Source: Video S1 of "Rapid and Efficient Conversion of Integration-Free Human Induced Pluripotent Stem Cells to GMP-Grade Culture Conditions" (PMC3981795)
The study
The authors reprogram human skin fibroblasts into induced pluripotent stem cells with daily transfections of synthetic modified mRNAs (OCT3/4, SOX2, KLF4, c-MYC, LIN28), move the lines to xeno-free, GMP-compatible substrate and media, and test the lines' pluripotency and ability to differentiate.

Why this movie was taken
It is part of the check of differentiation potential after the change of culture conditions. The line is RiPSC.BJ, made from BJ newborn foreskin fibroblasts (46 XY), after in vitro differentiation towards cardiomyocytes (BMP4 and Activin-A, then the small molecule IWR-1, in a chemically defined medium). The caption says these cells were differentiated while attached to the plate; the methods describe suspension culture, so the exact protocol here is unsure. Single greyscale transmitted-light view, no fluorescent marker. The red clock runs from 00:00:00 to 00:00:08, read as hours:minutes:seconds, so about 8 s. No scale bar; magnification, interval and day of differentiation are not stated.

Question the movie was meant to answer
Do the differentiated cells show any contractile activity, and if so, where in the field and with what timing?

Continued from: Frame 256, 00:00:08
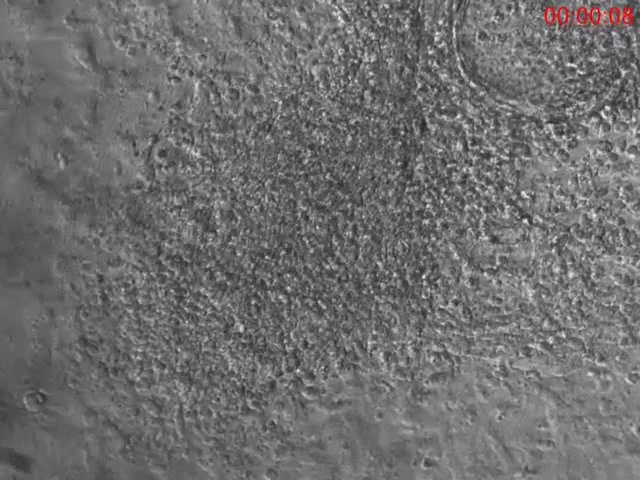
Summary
These cells descend from reprogrammed skin fibroblasts steered towards heart muscle. In other work, young cardiomyocytes pace themselves: membrane depolarisation admits calcium, sarcomeres shorten, gap junctions spread the impulse, and calcium removal lets the cells relax. Here a crowded, adherent mass thins into a flatter margin, beside a cyst-like structure and dark parallel strands.

The thick mass beats twice. At about 1.2–1.3 s its edges are drawn toward its centre, stay drawn in for about 0.3 s, and are back by about 1.6 s. At about 4.8 s the same pattern returns at about 70% of that size, is mostly released at 5.1 s and is complete by about 5.3 s. The strands, flat plate and cyst wall are tugged along with smaller excursions, as passive neighbours would be, while the thin margin hardly moves. Between and after the beats the tissue rests; no third beat comes before the movie ends. The flashes on the flank below the cyst come from a loose clump drifting steadily over the tissue, and the repeated loss of detail, as at 7 s, is compression.

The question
Yes, the cells contract. The beating site is the thick mass itself, which shortens almost as one unit toward its own centre, by roughly 1–2% of the distance between its sides. The two beats start about 3.5 s apart, equivalent to about 17 per minute, and each lasts roughly 0.3–0.5 s. Stem-cell-derived cardiomyocytes filmed singly in another study beat 12–66 times a minute [PMC3984432], so the rate is slow but in range. Only one interval was recorded and the following pause was a little longer, about 3.7 s, so regularity is unknown. Nothing here reports voltage, calcium or a cardiac marker; that the moving cells are cardiomyocytes is inferred from spontaneous, repeated, recoiling contraction after cardiac induction.

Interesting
1. The mass pulls inward from several sides around a nearly still centre, with the same pattern in both beats. This fits many coupled cells firing almost together, and dense cardiomyocyte aggregates form connected beating networks in other cultures [PMC8370973]. In the first beat the side near the cyst seems to start about a tenth of a second early, but the image is poor then and the second beat shows no such delay. I am confident of the inward pull, not of a pacemaker site. Fast calcium or voltage imaging would map where the impulse begins.

2. Cells in the pocket between the mass and the cyst are steady until the first beat, then slowly rearrange until about 3.6 s and never revert; the second beat does not add to it. The first beat may have dislodged loosely attached cells, but one occurrence could be coincidence. I am fairly sure of the movement and unsure of the cause. Longer recording with pacing, before and after blebbistatin, would test it.

3. The cyst wall and parallel strands move with the beat but less than the mass, so they probably act as the passive load it works against. The cyst could be an epithelial vesicle or a folded sheet, and the strands stroma or immature muscle. Their dragging is clear; their identity is a guess. Staining for troponin T, α-actinin, vimentin and E-cadherin, matched to a motion map, would show which cells pull and which are pulled.

